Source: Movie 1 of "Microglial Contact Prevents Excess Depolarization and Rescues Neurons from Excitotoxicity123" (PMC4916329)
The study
The authors make acute 250 µm slices of somatosensory (S1) cortex from Iba1-eGFP mice aged 28–42 days, fill single layer 2/3 pyramidal neurons through a patch pipette, drive trains of action potentials by injecting current at the soma, and image the neuron and microglia by two-photon microscopy while recording membrane potential.

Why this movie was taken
It is an example of one strongly stimulated axon and its surroundings. Red is Alexa Fluor 594 filling the patched neuron's axon; green is eGFP in microglia. The paper's usual strong stimulus is 6 min at 10 Hz; no blocking drug is mentioned for this movie. Single panel, x–y projections, one stack every 3 min. Labels with arrows mark the proximal (up) and distal (down) directions. Scale bar 5 µm. The caption gives 78 min in total, but the last frame is printed 168 min; the clock's zero and the stimulus time are unsure, and so is the match of file to caption.

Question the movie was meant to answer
How do the shape and brightness of a strongly stimulated axon, and the position of nearby microglial processes, behave over time?

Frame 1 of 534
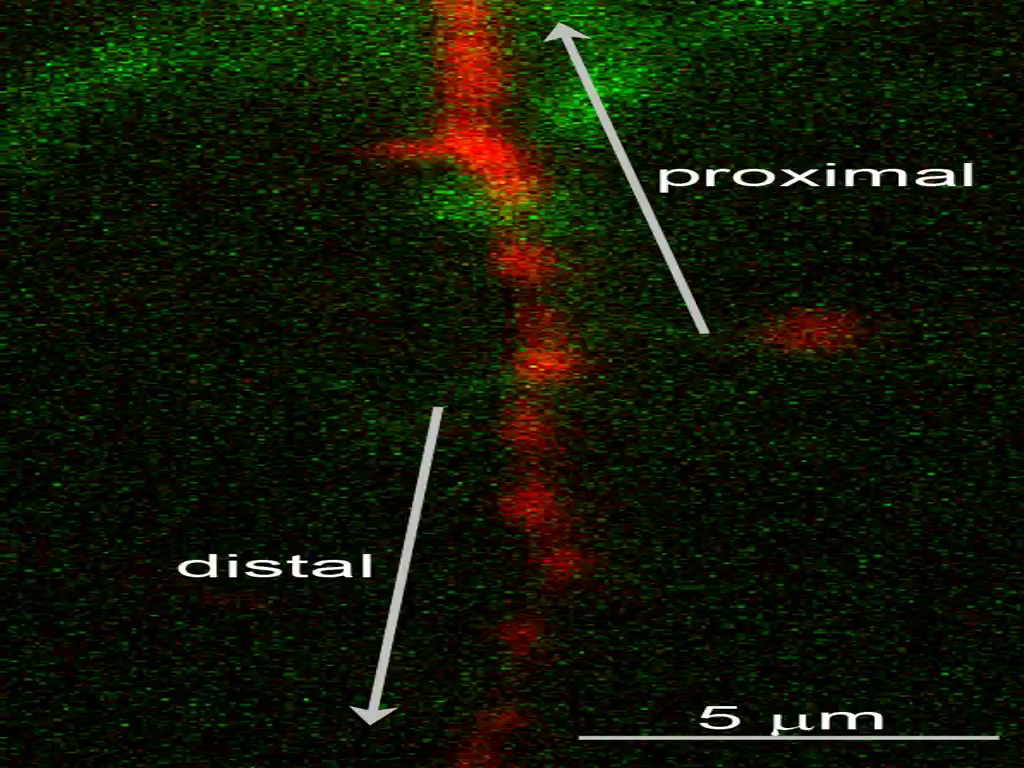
A layer 2/3 pyramidal neuron, filled with Alexa 594 through its patch pipette, sends its axon from the soma side down through tissue patrolled by eGFP-expressing microglia. Normally, sodium channels in the axon regenerate each spike and the Na⁺/K⁺-ATPase then restores the gradients. Microglia continually extend and retract fine processes, which in other work are steered by purines such as ATP through P2Y12 receptors. Driving long spike trains loads the axon with ions and raises its energy demand, so the experiment asks whether the axon swells or changes shape and whether microglial processes come to it.

At the outset the axon is dye-filled and traceable across the field. Its proximal part is thick and bright up to a bend, where a short side projection leaves, probably a collateral. Beyond it the axon is thinner and beaded, with dimmer links between the swellings. These may be ordinary en passant boutons, though early activity-induced beading cannot be excluded because the stimulus time is uncertain. The distal dimming fits a smaller dye volume, incomplete filling or a deeper course. Microglial processes already lie beside the proximal axon and just below the bend, while the distal axon has little eGFP around it; overlap in projection does not prove contact.

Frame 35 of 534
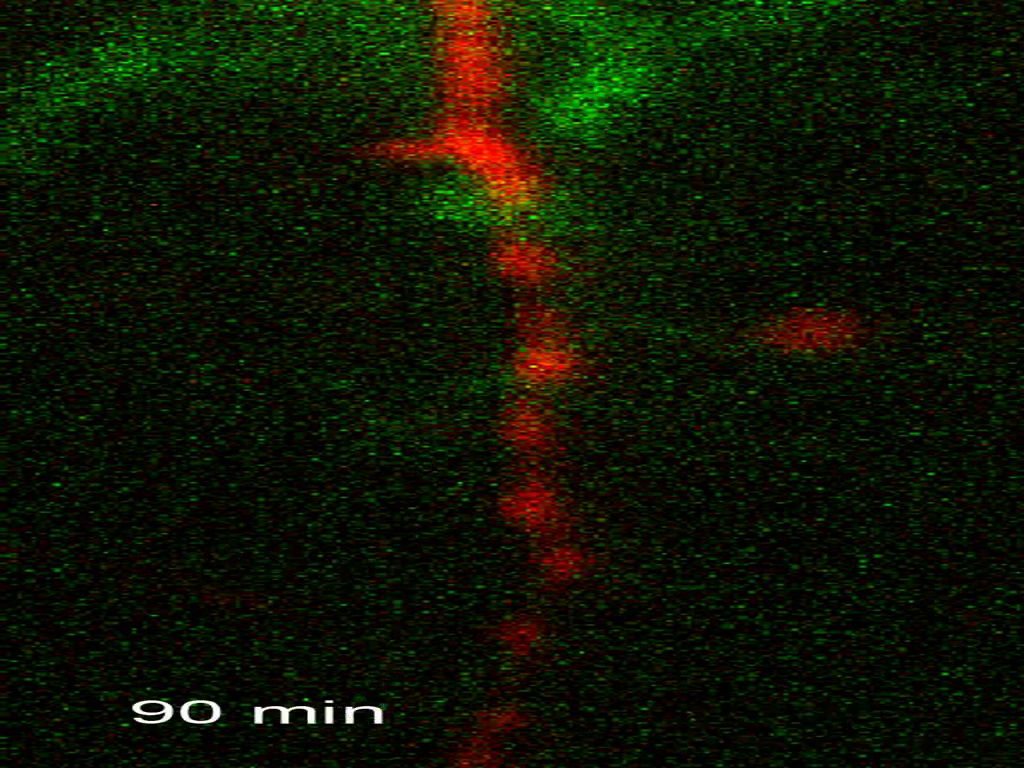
The axon and microglia did nothing visible here, and probably no biological time has passed. The axon's bend, side projection and every distal swelling are identical, as are the eGFP processes beside the proximal axon and below the bend. Even the background speckle matches, so this looks like one image stack held on screen. The unchanged picture therefore says nothing about how stable the axon is or whether the microglia are moving.

The clock now reads 90 min, and running from there to the printed 168 min gives exactly the 78 min in the caption. This supports the match of file to caption. In the companion movie of the same study the clock starts at stimulation, so this axon was probably first seen here about 90 min after its spike trains began, although nothing in this movie says so. My earlier "at the outset" should mean only the start of this movie. This state serves as the reference for later swelling, dye loss or process movement, but not as a pre-stimulus baseline.

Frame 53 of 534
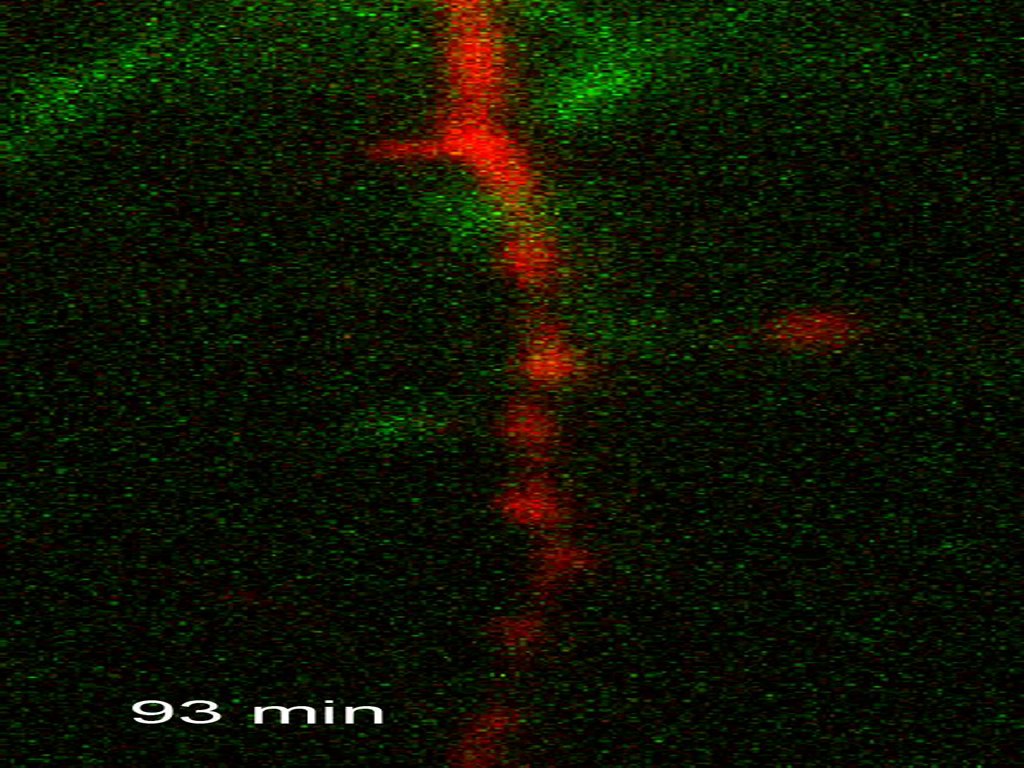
Over this first real 3-min step the microglia rearrange their processes while the axon holds its form, which fits surveying processes moving past a stable axon. A patch of eGFP that was barely detectable beside the distal beads is now distinct a short way from the axon. The process beside the proximal shaft looks narrower, and the signal just below the bend overlaps the axon less. In other work process tips move roughly a micrometre or more per minute, so ordinary extension and retraction could do this. A process shifting in depth could look the same, and one step cannot show attraction to the axon.

The axon keeps its bend, side projection and bead positions, so the beads are persistent varicosities rather than noise, whether boutons or earlier swellings. Its proximal shaft looks slightly slimmer and crisper, but a small focus change could explain that. There is no clear swelling or dye loss yet.

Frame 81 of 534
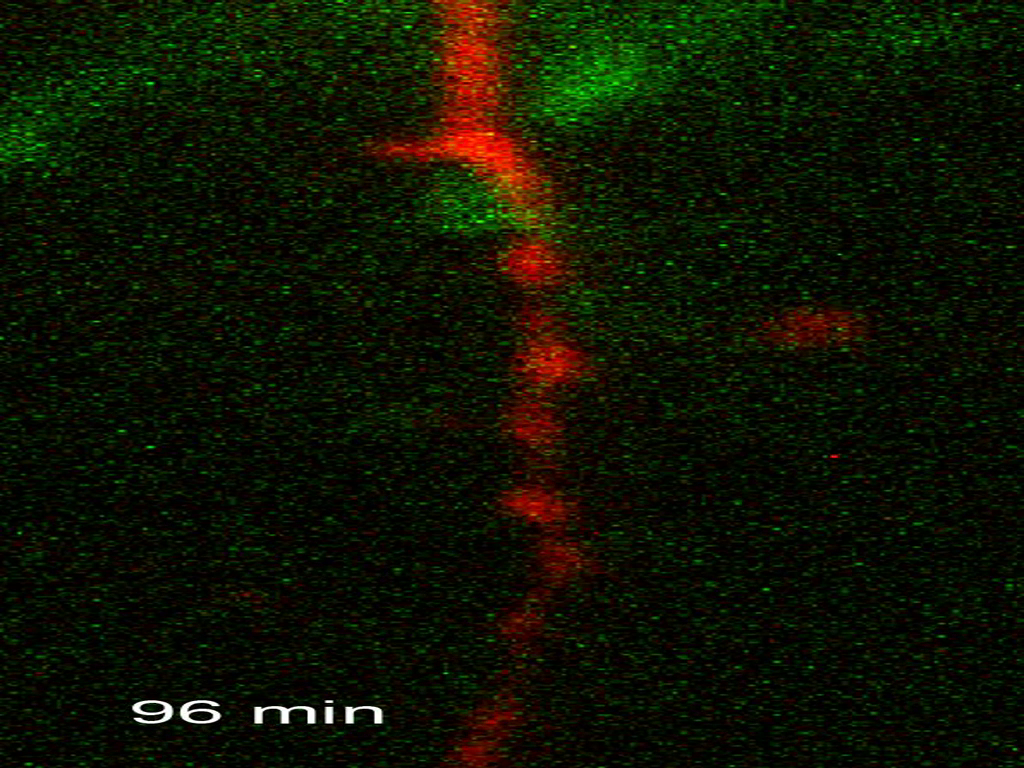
The microglia keep remodelling around a nearly unchanged axon, and the most telling move is a withdrawal: the eGFP patch that had appeared beside the distal beads is almost gone 3 min later. That brief visit fits a surveying process that extended and retracted, or passed through the imaged depth, and argues against lasting recruitment to those beads. Near the bend, the eGFP signal becomes denser and better defined in the angle between the axon and its side projection, while the process beside the proximal shaft broadens. These microglia may be spreading their process tips there, perhaps guided by local purines, but random survey or a depth change would also fit, and contact is unproven.

The axon keeps its bend, side projection and bead spacing, so its membrane and dye content appear intact. The proximal shaft looks slightly wider and softer-edged again, reversing the slimming noted earlier; that change was therefore probably focus or noise rather than a volume change.

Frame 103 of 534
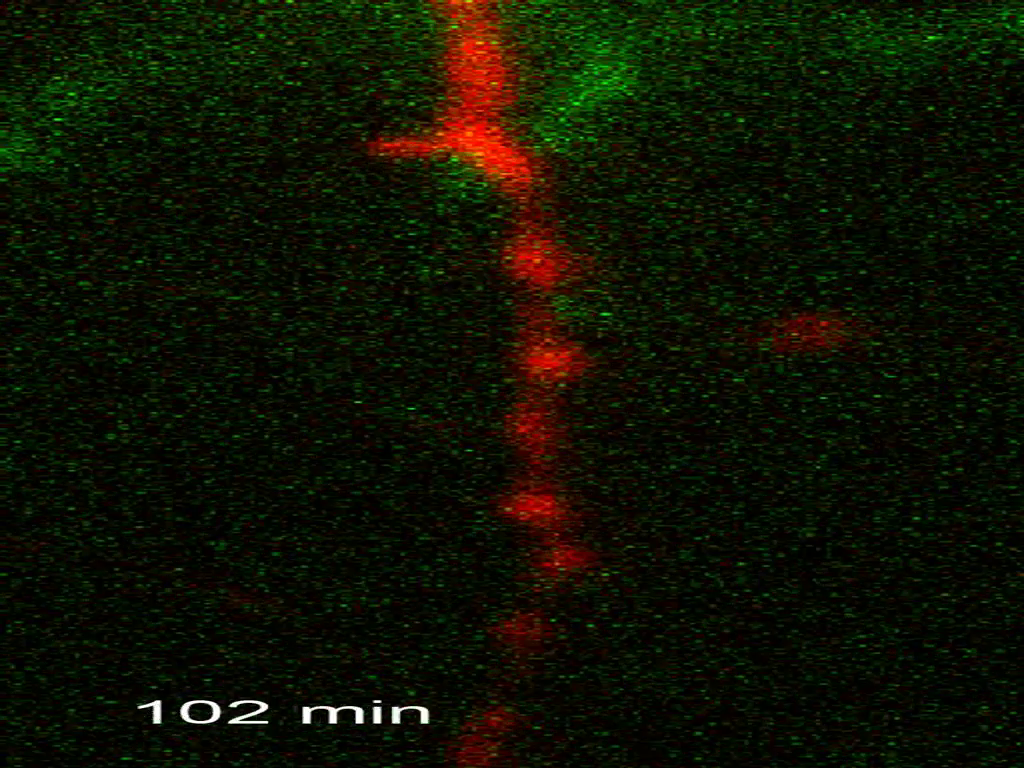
The microglia pull back from the angle between the axon and its side projection: the eGFP signal there shrinks over two successive 3-min steps to a small remnant against the bend. My earlier suggestion that process tips were gathering there now looks like a passing visit, though a shift in depth could also hide them. On the other side of the proximal shaft, the neighbouring process first lengthens toward the bend, then becomes narrower and dimmer while keeping a faint tip directed there. This opposite behaviour within a few micrometres fits independent, actin-driven survey better than one strong purine signal drawing all processes in.

The axon keeps its branch and bead positions, but the stretch between the bend and the first bead becomes dimmer and now looks like a thin link. Local thinning there, with dye held in the neighbouring swellings, is possible. A small tilt in depth, or the loss of overlapping eGFP, could look alike, so this is not yet evidence of beading or injury.

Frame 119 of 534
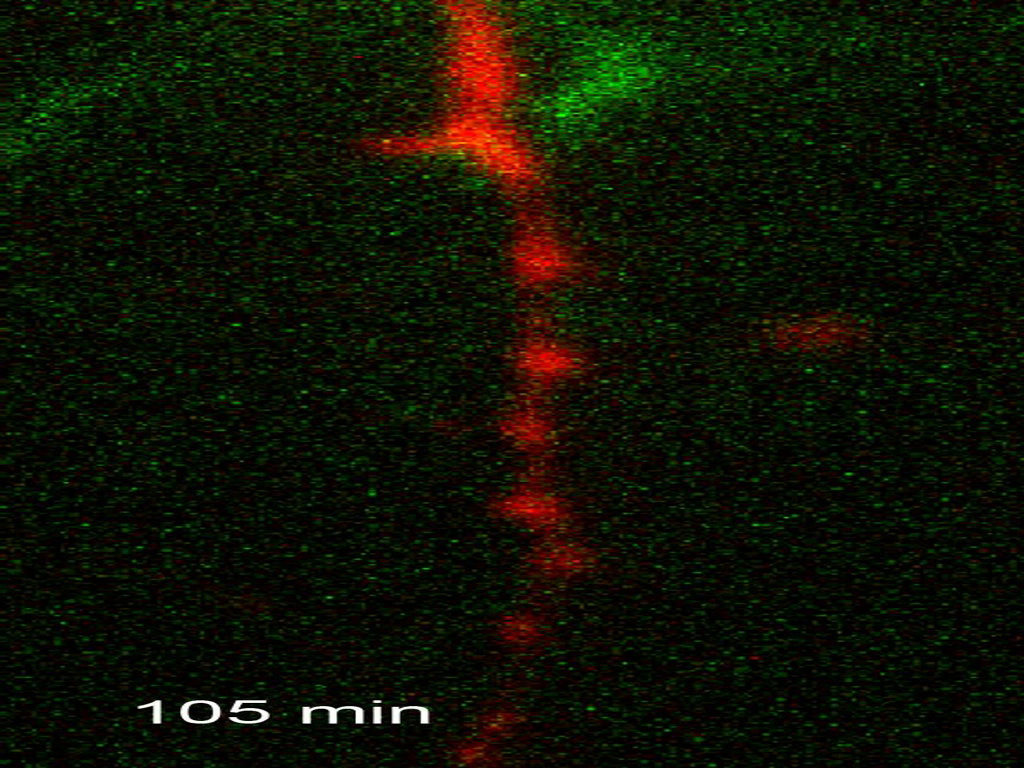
The microglia keep redistributing their processes. In this one 3-min step, eGFP concentrates in the process beside the proximal shaft, while the faint tip it held toward the bend shortens away. The remnant in the angle with the side projection nearly vanishes, and a faint eGFP wisp between the first two beads also fades. Process material is probably being drawn back into a thicker stalk as tips retract, though a shift in depth could also brighten one process and hide others. Either way, the axon is gaining no lasting microglial cover.

The axon keeps its bead positions, but the links between the upper beads look narrower and dimmer, so the varicosities stand out more. Shaft thinning, with volume kept in the beads, would look like this. However, the side projection and most distal segment also dim, so slight defocus or dye loss remains plausible. The beads themselves have not clearly enlarged, which argues against overt swelling so far.

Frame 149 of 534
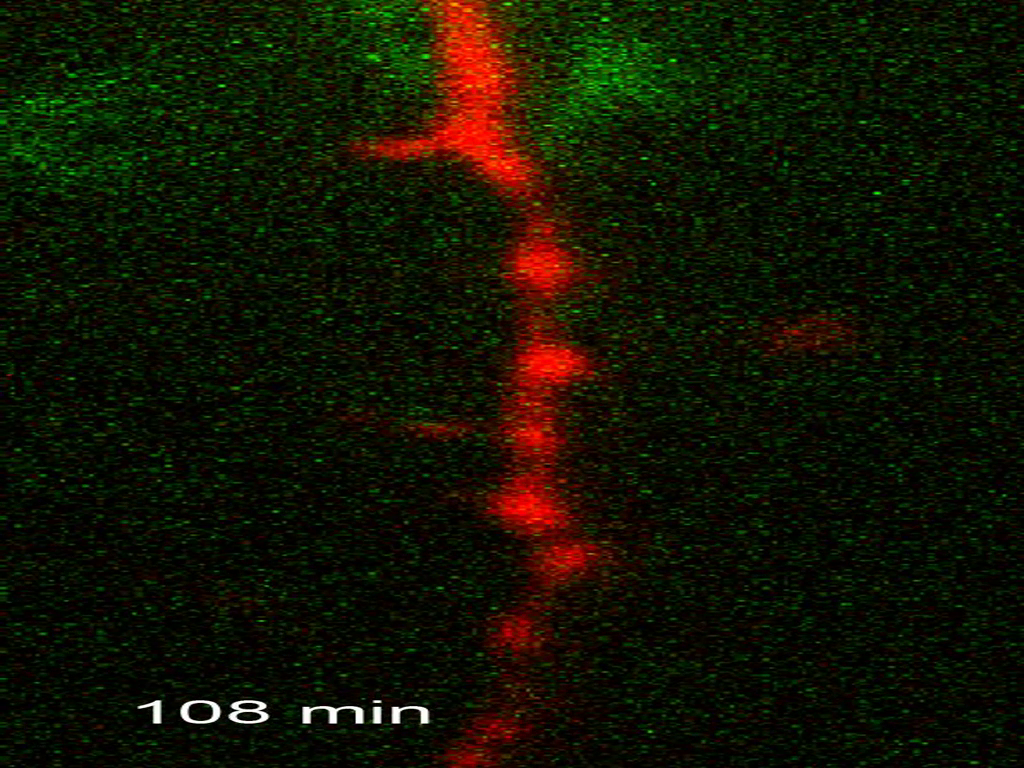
The axon abruptly gains dye: within one 3-min interval the beads and links beyond the bend become about twice as bright overall, and the proximal shaft gains about a fifth, while every bead keeps its place. The shaft and the more distal stretches also look about 10–25% wider, though the first two beads hardly widen. Swelling could do this if sodium and chloride entry during firing outran pumping and drew in water. Water alone would dilute the dye, but the patched soma may supply more. A thin side process beside the third bead, barely visible before, is now clear, as expected if fine branches also fill or swell.

A depth shift remains an alternative. However, the isolated dye-filled segment beside the axon only continues its gradual fading, so stronger laser power or detector gain is not the cause. My earlier suggestion of shaft thinning or dye loss is weakened.

The microglia show a more diffuse process beside the proximal shaft, and new eGFP appears across the axon from it, above the side projection. Process extension or a depth shift could explain this; the distal beads still gain no clear microglial cover.

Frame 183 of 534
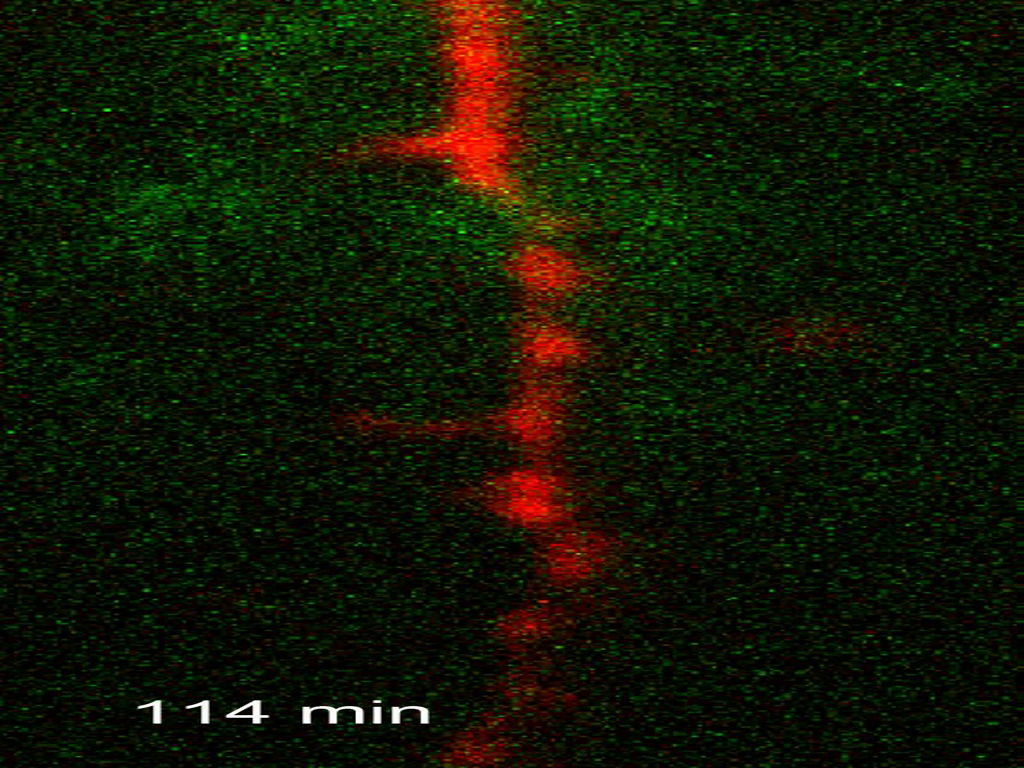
The microglia return to the thin axon link between the bend and the first bead. The dense process beside the proximal shaft loses its compact form by 111 min. By 114 min, diffuse eGFP flanks and overlaps the link at about the strength seen at the start of the movie, though broader on the shaft's far side. A separate patch beyond the side projection lies further distally and closer to the axon. Processes probably branched or flattened there, perhaps following local purines, but out-of-focus eGFP could also look diffuse, and wrapping is unproven.

The axon keeps part of the dye it gained at 108 min: the stretch beyond the bend dims at 111 min but brightens again at 114 min, to roughly one and a half times its 105-min level, and the lower beads stay wider. This persistence favours real swelling or extra dye over one stray focal plane, though a lasting depth change would look similar. By 114 min the bend ends bluntly above a faint link, and the first two beads lie closer together, which suggests local tissue deformation or a tilt in depth. The thin process at the third bead now joins the axon, supporting a fine collateral.

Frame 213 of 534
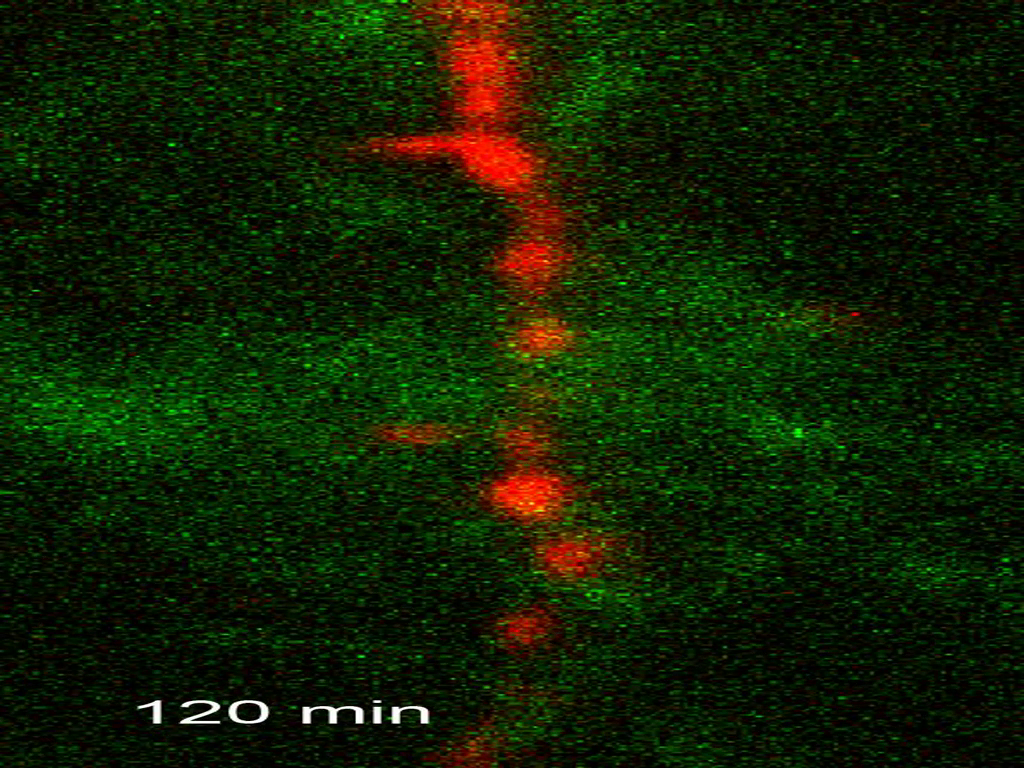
The microglia now extend across the beaded axon: by 117 min eGFP flanks the stretch between the first two beads, and by 120 min a broad band crosses the axon around the second and third beads, with a smaller patch by the fifth. The signal advances distally, overlaps the second bead and reaches well beyond the axon on both sides. This is the strongest approach yet, perhaps guided by purines from a stressed axon; in other work, repeated firing makes microglial processes converge on axons (PMC5237828). A microglial cell shifting into the imaged depth could also produce it, and wrapping is unproven.

The axon stays about one and a half times brighter beyond the bend than at 105 min, with wider lower beads, so its apparent swelling has outlasted four steps and preceded this microglial band. By 120 min it looks more beaded: its bend rounds, the fourth bead brightens to more than twice its 105-min level, and the link between the second and third beads nearly disappears, as does the collateral's connection to the axon. Ion loading and cytoskeletal disruption could redistribute cytoplasm this way, though a tilt in depth remains possible. The link below the bend has returned, so its earlier blunt ending was not a break.

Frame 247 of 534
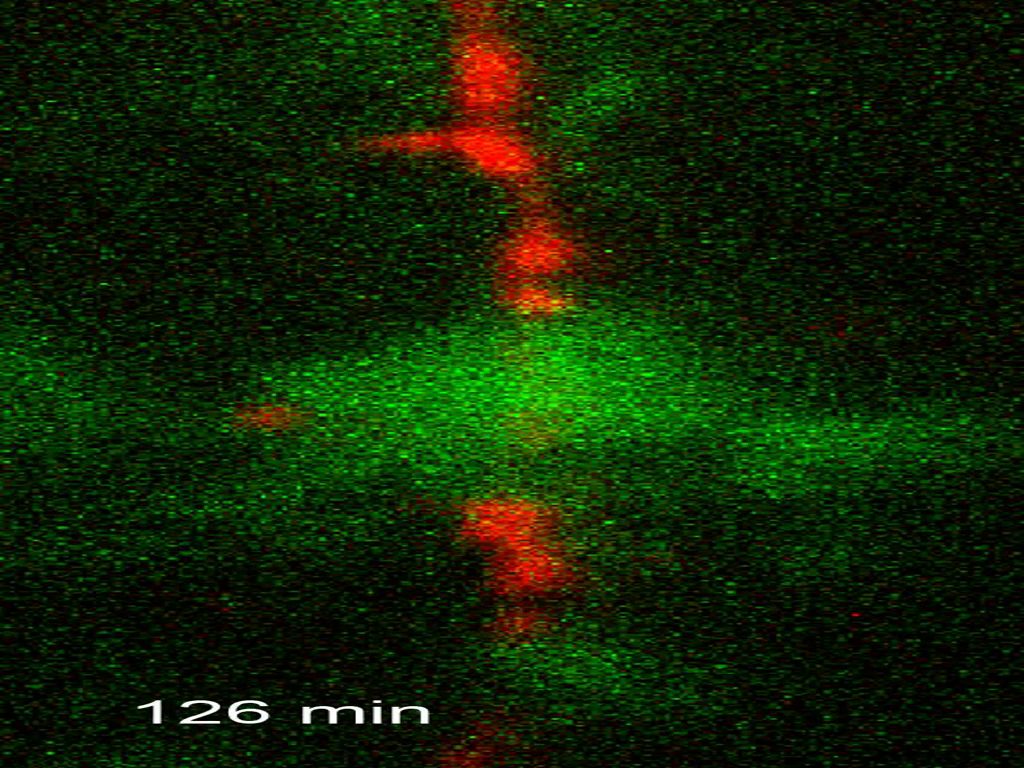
The microglia consolidate their approach: over two 3-min steps, the diffuse eGFP across the axon gathers into a dense, broad structure tapering to both sides, between the second and fourth beads, and its total signal about doubles. Unlike the earlier brief visits, this one builds. Process material is probably flowing in, perhaps drawn by purines from the stressed axon, although a cell body rising into the imaged depth could look similar. Contact or wrapping is still unproven.

The axon dims sharply where the microglia cross it, leaving the third bead as a faint trace, while the beads beyond stay bright. eGFP in a separate channel should not mask Alexa dye, so the axon has probably thinned or been displaced in depth; the trace suggests it is not severed. The second bead shifts toward the first and the fourth moves distally to join the fifth in a thick segment. The stretch between second and fourth becomes over a third longer, while the branch point, first bead and last bead barely move. Drift of the whole slice cannot do this, so the growing microglial structure is probably pushing the axon apart locally. The collateral fragment also moves outward.

